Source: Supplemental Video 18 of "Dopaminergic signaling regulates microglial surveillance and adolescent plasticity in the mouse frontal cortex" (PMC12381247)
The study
The authors use two-photon imaging through a chronic cranial window in awake, head-fixed mice to film microglia in frontal cortex area M2, and test how they behave when dopamine axons are activated and when certain receptors are blocked by drugs.

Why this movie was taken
It belongs to the adolescent experiments with clopidogrel ("Clo", 50 mg/kg i.p., 2 h before imaging), an antagonist of P2RY12, a purinergic receptor found only on microglia within the brain. Mice are Cx3cr1-GFP x Th-Cre; GFP labels microglia, shown in greyscale. Dopamine axons carry ChR2-tdTomato but are not displayed. Blue light (473 nm) is given over the window as one pulse train per minute for 10 min, with imaging between trains. Single panel, z-projection (probably 10 µm, as in matching movies), one frame per minute, labelled from 0 min to 10 min Stim. Scale bar probably 20 µm, as in the related figure and movies.

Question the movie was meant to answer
With P2RY12 blocked, do microglial processes change during dopamine axon stimulation, and if so how?

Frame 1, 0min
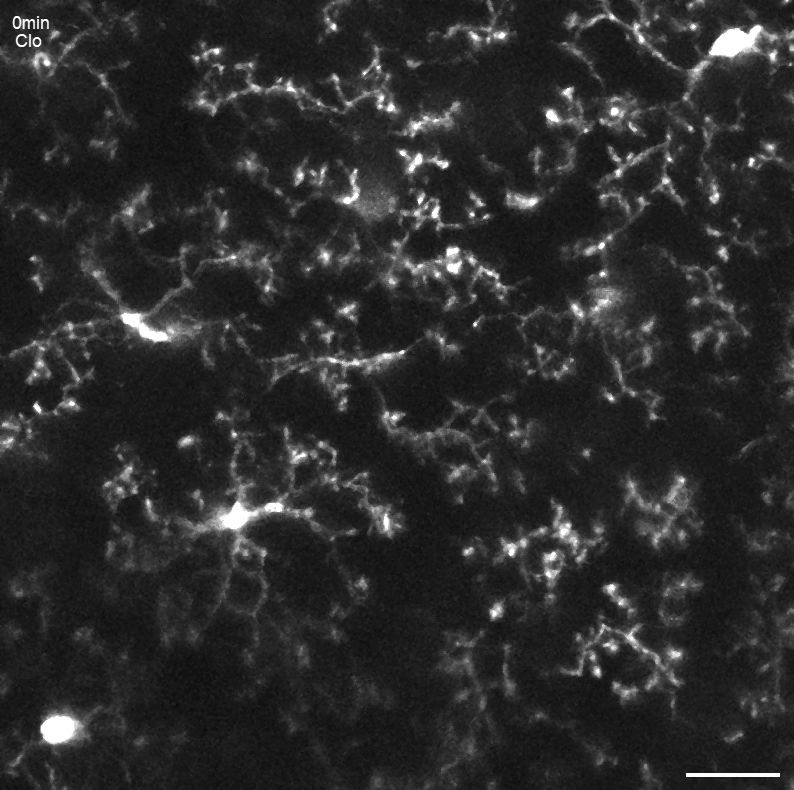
Microglia, the brain's resident immune cells, tile the adolescent frontal cortex here, each holding its own territory with a small soma and branching processes. GFP driven from Cx3cr1 fills the cells, so the frame shows their shape but not receptor activity. In healthy cortex the somata stay put while processes extend and retract over minutes, sampling synapses, axons and vessels. P2RY12 senses ADP, much of it derived from released ATP, and steers processes toward its source through Gi signalling. Dopamine axons run unseen through this tissue; the experiment asks whether microglia still respond when those axons are driven by light and P2RY12 is blocked by clopidogrel.

At 0 min, before stimulation, the cells look ramified and surveillant. One microglion sends primary processes in several directions, splitting into fine, knobby tips across roughly 60 µm if the bar is 20 µm. Tufts without a soma probably belong to cells centred above or below this thin slab. No cell has visibly withdrawn its arbor into an amoeboid form, and processes do not converge on any one spot as they would around an injury. Two hours of drug has therefore not grossly collapsed the arbors, though one frame cannot show motility or confirm receptor block.

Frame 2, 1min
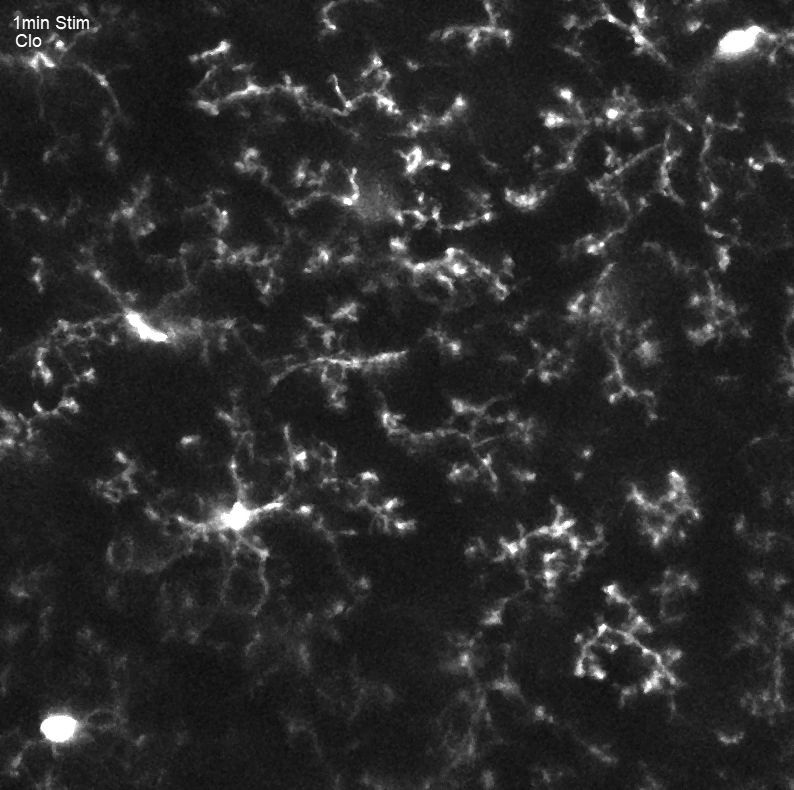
Microglia keep surveying after the first pulse train: they rework their fine tips while somata and main trunks hold their places, so P2RY12 block has not frozen the processes. Between the soma-bearing cells, a thin branch that reached out from one arbor is no longer traceable, while a neighbouring tuft has rearranged its end branches and terminal knobs. Changes of this size within a minute fit actin-driven extension and retraction of small branches. In other work, baseline surveillance depends largely on the potassium channel THIK-1 and can continue without P2RY12, whose main role is directing processes toward ADP.

Gains and losses are scattered, with no shared direction, convergence or obvious overall growth. Some are probably a slight focus shift in the awake mouse, since a thick branch near the upper soma also dims. With only one pre-stimulation frame, this turnover cannot be credited to dopamine axon activation.

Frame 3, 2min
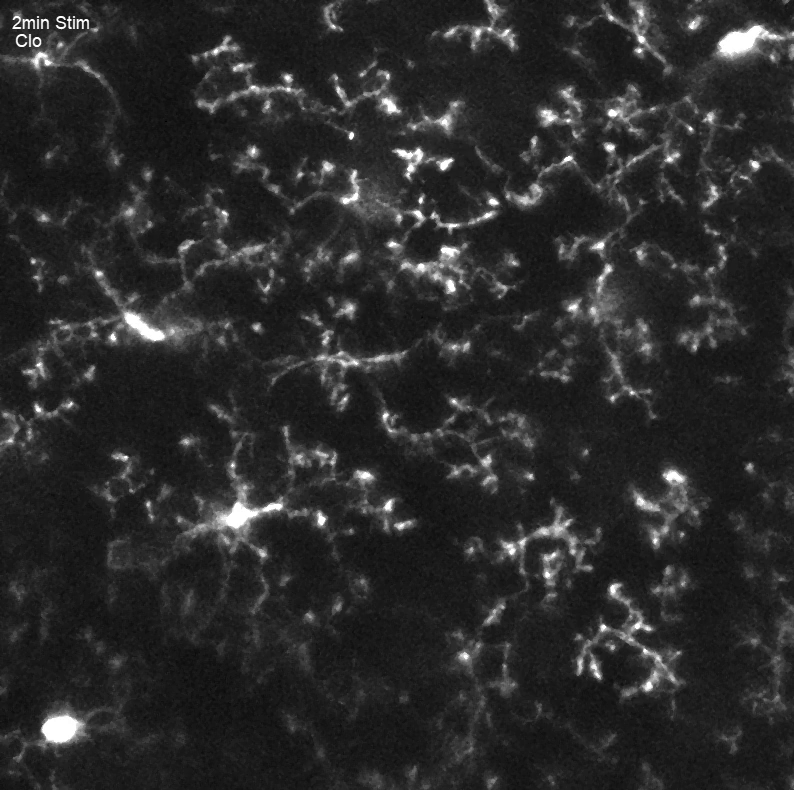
The microglia are still surveying after the second pulse train, with somata and main trunks in place and tips being reshaped one by one. Among the lower arbors without a soma in view, one branch now ends in a hooked tip, and a neighbouring tuft has a different set of terminal knobs. This is what independent actin remodelling of each tip would produce.

The most striking change is probably not growth. A cup-shaped tuft that looked isolated a minute ago now joins the neighbouring arbor through a thin, bent process. It spans close to 20 µm if the bar is 20 µm, whereas surveying processes in other work typically move a few micrometres per minute. Other fine connecting branches appear nearby while faint processes below the central soma dim, so a small depth shift in the awake mouse likely exposed existing branches.

Tips show no convergence or shared outward growth, so a response to the dopamine axons is not evident yet.

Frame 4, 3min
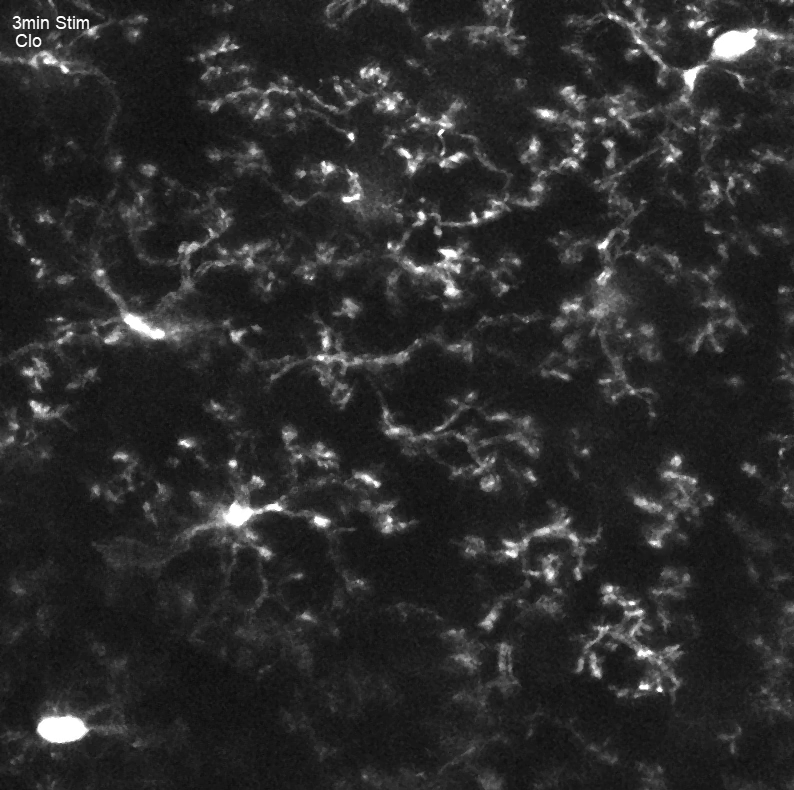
The microglia have probably changed less than they seem to: the awake brain has most likely moved slightly in depth, bringing other parts of the same arbors into view. The upper-right microglion shows a thick branching trunk beside its soma, which was already in view at 0 min, and the central cell's upward branch dims. Trunks of that calibre do not form in a minute. The thin link to the cup-shaped tuft has broken: its far half is gone, while the near half stays as a branch now set with knobs, so it did not simply drop out of the slab as a whole.

Real tip remodelling probably continues underneath. Beneath a long process in the upper left-middle territory, a bulb seen a minute ago has become a short oblique stub about 6 µm long. The arched process now carries short knobs along its length, and its end appears to meet the cup-shaped tuft, where a small gap lay a minute ago. This could be a brief contact or simply overlap in the projection, and some fine tips are blurred or doubled by motion.

Microglial tips look denser in places, but with this shift that is not evidence of outgrowth or of a response to the dopamine axons.

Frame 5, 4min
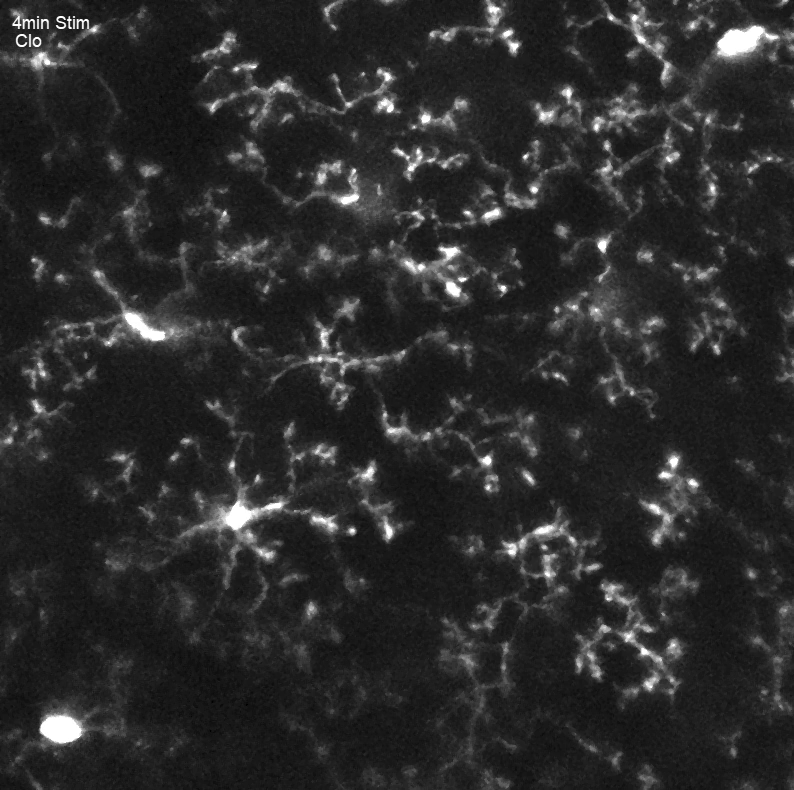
The microglia are still surveying after the fourth pulse train, with somata fixed and no shared direction of tip movement. Much of the larger change again looks like depth drift: the upper-right microglion's thick trunk dims, the central cell's upward branch returns, and long fine branches appear below the ring-shaped tuft. This supports the earlier view that these branches already existed.

One process may really be growing. In the upper left-middle territory, the stub seen at 3 min is now a branch reaching about 8 µm from its parent process, along the edge of a dark space and toward a separate tuft. It kept lengthening while the depth shift reversed, at about 2 µm in the minute, a usual pace for a surveying process.

The possible contact between the arched process and the cup-shaped tuft did not last: the arch now ends in a bright, blunt tip with a small gap before it. Near the middle trunk, the branch that ran from the elongated soma's side toward the trunk has its knob bent into a hook, by local actin remodelling or because only part of the branch is in view.

Gains and losses remain mixed, so the P2RY12-blocked cells show motile tips without a common direction; the dopamine axons are not displayed.

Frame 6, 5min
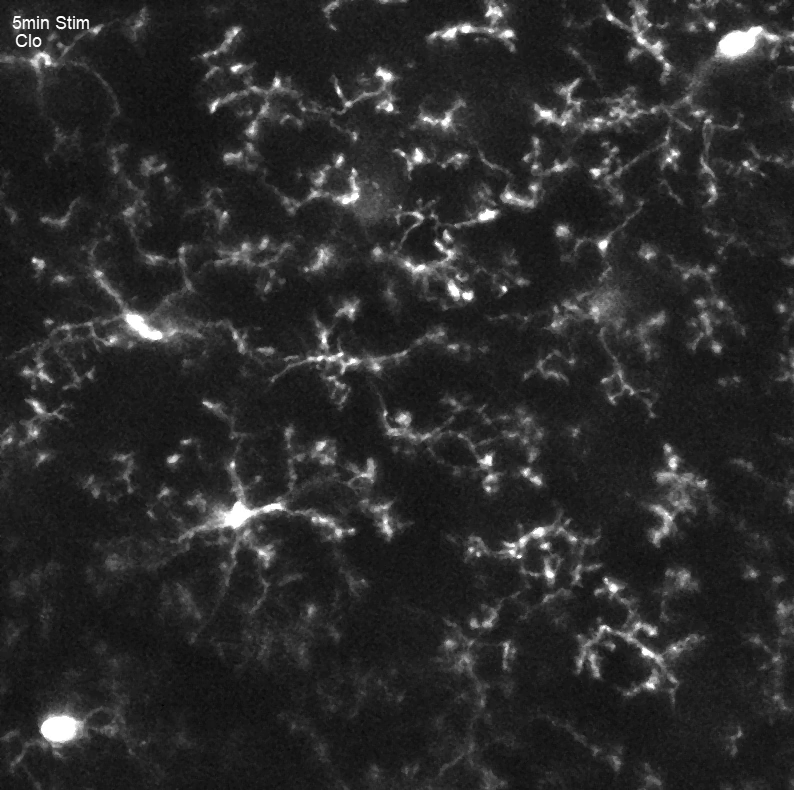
The microglia continue to rebuild individual tips after the fifth pulse train, with somata fixed and arbors neither growing outward together nor withdrawing. The new branch in the upper left-middle territory lengthens again, to about 10 µm, and its bright end now almost touches the tuft it was approaching. Four minutes of advance in one direction at about 2 µm per minute is better explained by extension than by drift, although a beaded branch tilting into the slab could look similar.

In the tuft beneath the arched process, a thick, blunt ending now resolves into short finger-like tips, and the single bright bulb below it appears as two. A terminal may be splitting as local actin is remodelled, although sharper focus could simply separate structures that were already there.

The hook near the middle trunk now lies along a nearly continuous process running from the elongated soma toward that trunk, so it was probably part of a longer branch only partly in view. Likewise, the ring-shaped tuft's side branch looks better connected while the long branches below it fade, which fits depth drift.

Halfway through stimulation, the P2RY12-blocked cells still show mixed local turnover, with no evident directed response.

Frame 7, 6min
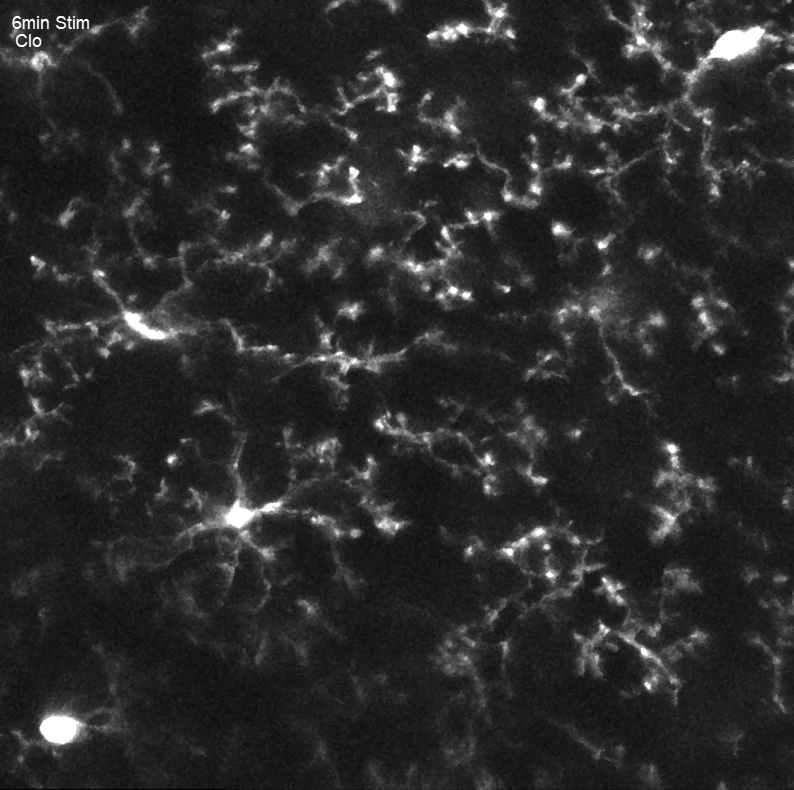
The microglia keep reshaping individual tips after the sixth pulse train, while their somata stay fixed and their arbors show no common direction of growth. The arched process, which ended in one bright bulb, now carries two adjacent swellings, and the branch that grew along the dark space now forms a beaded bridge to the tuft beyond it. Local actin remodelling could produce both changes within a minute, though a tilt or depth shift could also re-project the same tips. The cup-shaped tuft's raised knob brightens again, but it was already present at 4 min and need not be new.

Depth movement clearly contributes. The upper-right microglion's thick trunk is visible again while the far part of the central cell's upward branch dims, much the pairing seen at 3 min. The arch's stalk and the thin link below the middle trunk also fade. In the tuft beneath the arch, the paired bulbs remain separate, modestly supporting two distinct endings, but the finger-like tips are less resolved.

The P2RY12-blocked cells show local gains without a shared outgrowth or withdrawal; contact with the undisplayed dopamine axons cannot be judged.

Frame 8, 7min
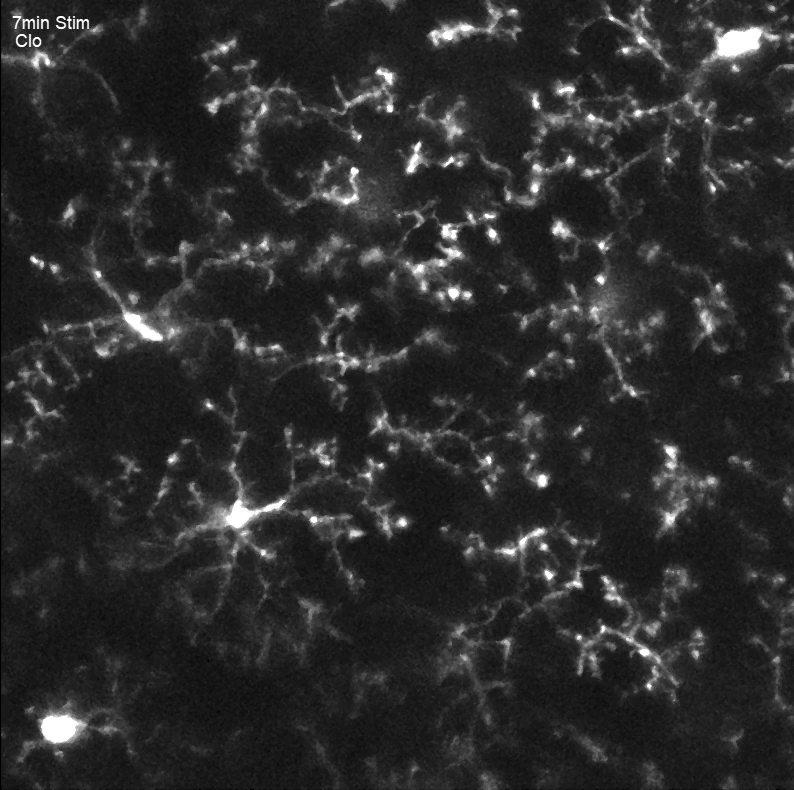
The microglia still survey tip by tip after the seventh pulse train, with somata anchored and no shared direction of growth. Between the middle trunk and the upper-right cell, a bulb that looked isolated now joins a neighbouring process through a thin link. The curled side branch on that link had already shown at 4 and 5 min, so this is probably an existing stalk brought back into view. The forked stem above the middle trunk, present since 3 min, now runs clearly into the tuft above it, although its foot no longer meets the trunk. Fine branches sharpen, the upper-right trunk dims and the central cell's upward branch returns, reversing the 6 min pairing.

Local remodelling is more plausible where the arched process, which ended in a bright swelling, now has a separate bulb just below its end, and where the bulb on the upper-right cell's arbor has given way to a chain of short knobs. Actin-driven tip turnover could do this, though reprojection remains possible. The branch bordering the dark space stays joined to its neighbouring tuft, so that gain has outlasted the focus changes.

Clearer arbors here should not be read as general outgrowth; the P2RY12-blocked cells remain ramified, without an evident directed response.

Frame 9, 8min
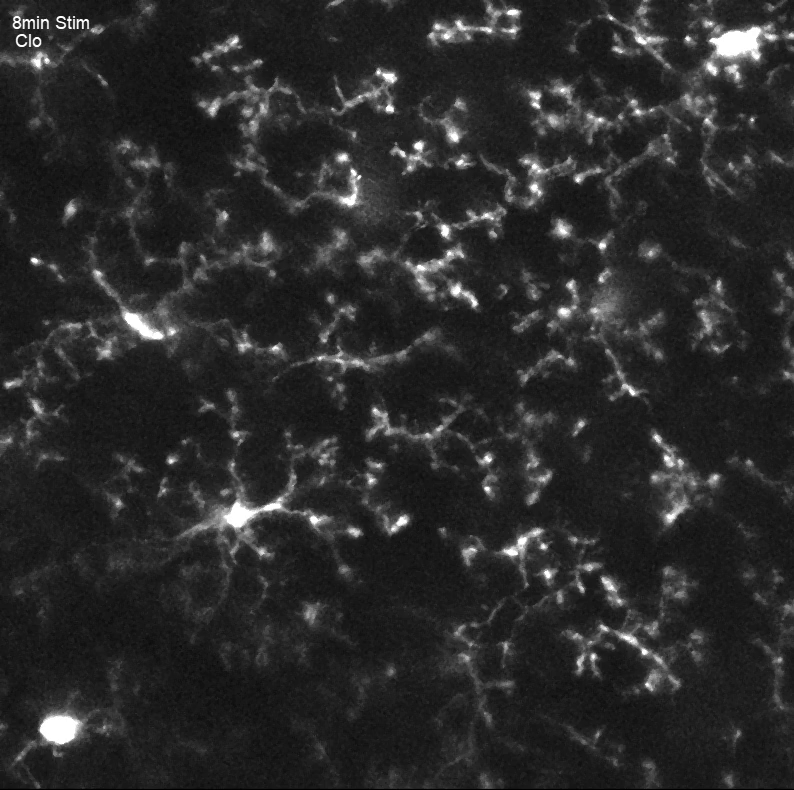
The microglia keep remodelling their endings after the eighth pulse train, while somata stay fixed and arbors do not converge. In the upper-middle territory, a tip that had become compact opens again into a small star of knobs, much as in the first minutes, and a row of separate beads has given way to a short, thick rod. Beside the upper-right soma, where the surface was smooth, several rounded bulbs now appear. The ring-shaped tuft changes the other way: its upper arc thins and breaks, so this territory may be retracting. Opposite changes in neighbouring places fit actin remodelling set locally rather than a tissue-wide cue, though re-projection could contribute.

Connections exposed last minute test the depth-shift reading. The thin link to the isolated bulb persists, supporting a real stalk, but its curled side branch fades. The forked stem above the middle trunk loses its left prong, and fine processes below the central soma dim, consistent with slight depth movement.

A bright bulb on a short stalk now appears beside the hazy spot, probably an out-of-focus soma. Such gains among losses are not net outgrowth in these P2RY12-blocked cells.

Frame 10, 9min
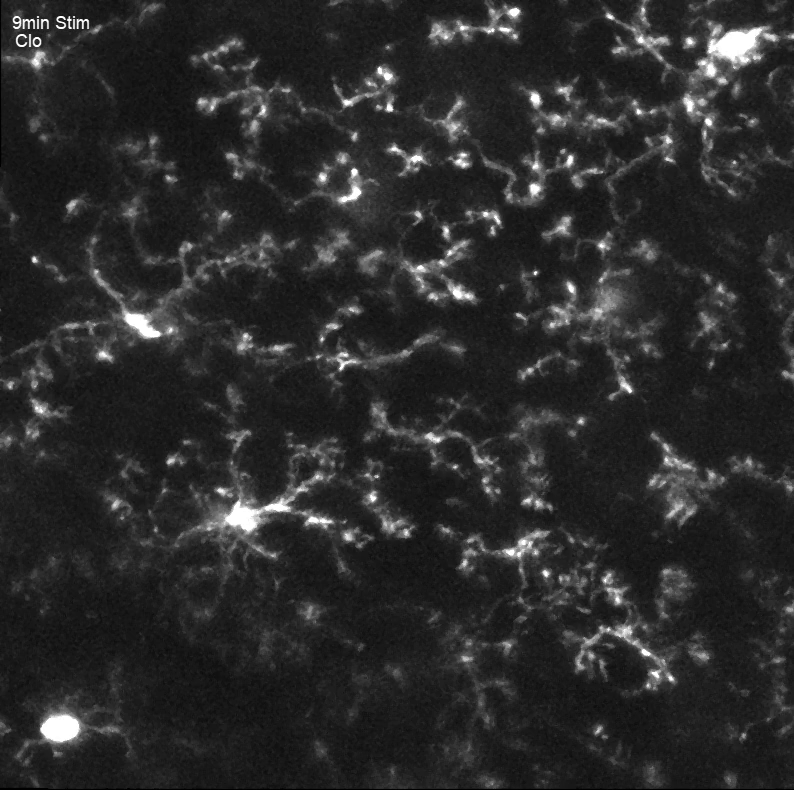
The microglia keep their somata anchored after the ninth pulse train while their finer branches rearrange, again without a common direction. The upper-right microglion changes most: rounded bulbs now crowd its soma and run down its trunk, where only a few stood a minute ago. They could be short protrusions, swollen endings drawn back toward the cell, or processes entering the slab from another depth.

The central cell's rightward trunk now carries a thick oblique branch ending in a looped mesh of fine processes, where a slimmer, upturned branch stood. A faint arc had followed a similar course in earlier frames, so depth drift probably brought it into view, and the left end of the middle trunk fades at the same time. The curled side branch near the isolated bulb is back, so its loss at 8 min was probably a focus change.

Other endings also change shape. The isolated bulb becomes a short, lobed tip, and the fork below the hazy soma keeps only its left prong. Around the ring-shaped tuft, many tips look streaked, so brain motion contributes. The small star of knobs persists, making that opening more credible as a real change.

With gains still offset by fading branches, the P2RY12-blocked cells show no evident net outgrowth.

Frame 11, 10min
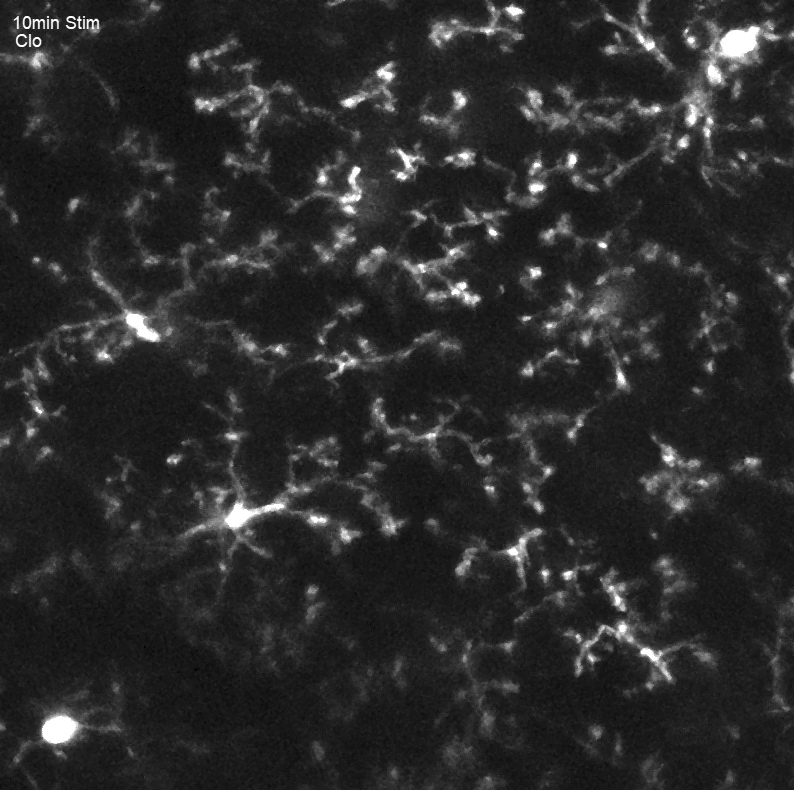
The microglia end the ten stimulation minutes still ramified and still reworking individual endings, with somata anchored and no shared direction of growth. Below the hazy soma, the process whose fork had been losing its right prong since 6 min has now lost the left one too and ends in a blunt, swollen tip, as if its prongs were drawn in. A thin strand now leads from this tip toward a lower arbor, but one frame cannot separate new extension from a branch entering the slab. The bulbs along the upper-right cell's trunk are larger still, and the ring-shaped tuft is reduced to a fork with separate bulbs.

Depth drift explains other changes. The central cell's thick oblique branch has thinned and its looped mesh looks partly detached, supporting the view that drift exposed it. The star of knobs persists.

Visible process length in this frame is about 15% below the start, but the frame is also the softest, so part of the loss is probably focus. The study describes undrugged cells as reducing surveillance during these ten minutes, so the test here is whether withdrawal is prevented, not whether processes grow out. P2RY12-blocked microglia remain motile and, if anything, thin slightly; this does not show that the receptor is needed.

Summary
Microglia survey frontal cortex by holding their somata still while actin-rich fine processes extend and retract. P2RY12 normally steers those processes toward ADP; here clopidogrel is meant to block it while dopamine axons, not displayed, are driven by light. Surveillance itself does not need P2RY12 in brain slices [PMC5783715].

The cells are ramified at 0 min and remain so at 10 min. Somata never visibly migrate and no arbor becomes amoeboid. From 1 min onward, individual endings gain, lose or reshape knobs, hooks and prongs. The best candidate for real extension is a branch in the upper left-middle territory that lengthens to about 10 µm between 2 and 5 min, at about 2 µm per minute, and then stays joined to a neighbouring tuft. The best candidates for retraction are a fork that loses its prongs from 6 to 10 min and ends in a blunt swelling, and the ring-shaped tuft that breaks up from 8 min.

Trunks also come and go, notably the upper-right cell's thick trunk (visible at 0, 3 and 6 min) and the central cell's upward branch. Such rapid, reversible changes are probably depth drift in the awake brain.

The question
The movie answers this partly. With P2RY12 blocked, microglial processes still change during stimulation, tip by tip and without convergence. The study's captions describe undrugged stimulated cells as reducing surveillance over these ten minutes, so the response to look for is withdrawal, not outgrowth. Visible process length falls by about 7-11% from the first three frames to the last three. It falls 9-12% in the saline-plus-stimulation companion, but stays within 2% with the D1 blocker, whose caption says retraction is inhibited. This example therefore gives no sign that blocking P2RY12 abolished the early thinning. The evidence is weak: the other undrugged stimulated example falls only 0-4% by this measure, late frames here are softer, and the lit area is nearly constant in every frame, probably because brightness was evened out. With one pre-stimulation frame and single fields, small net changes, axon contacts and receptor block cannot be judged.

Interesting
1. The ring-shaped tuft in the lower right is nearly closed at 5 min, opens by 8 min, and is a fork with separate bulbs at 10 min. The arched arbor just below stays sharp, so one territory may be retracting locally. Confidence is moderate to low, because tissue tilt could do this. Deeper z-stacks with a structural reference channel would test it.

2. Processes in the upper left-middle territory come to curve around a dark space roughly 20 µm wide, as the new branch closes its left side by 5 to 6 min. They may be touching a neuronal soma; P2RY12 is a key component of microglia-soma junctions in other work [PMC12782555], so such contact under clopidogrel would be notable. Confidence that the branch grew is moderate; that the space is a soma, low, since a vessel would also look dark. Neuronal and vessel labels, with and without clopidogrel, would tell.

3. The upper-right microglion gathers rounded bulbs around its soma from 8 min and along its trunk by 9 and 10 min, where surfaces were smooth before. They could be new short protrusions, swollen endings drawn back, or existing ones brought into the slab. Confidence is low. Faster volumetric imaging with an actin reporter, with and without light, would distinguish these.

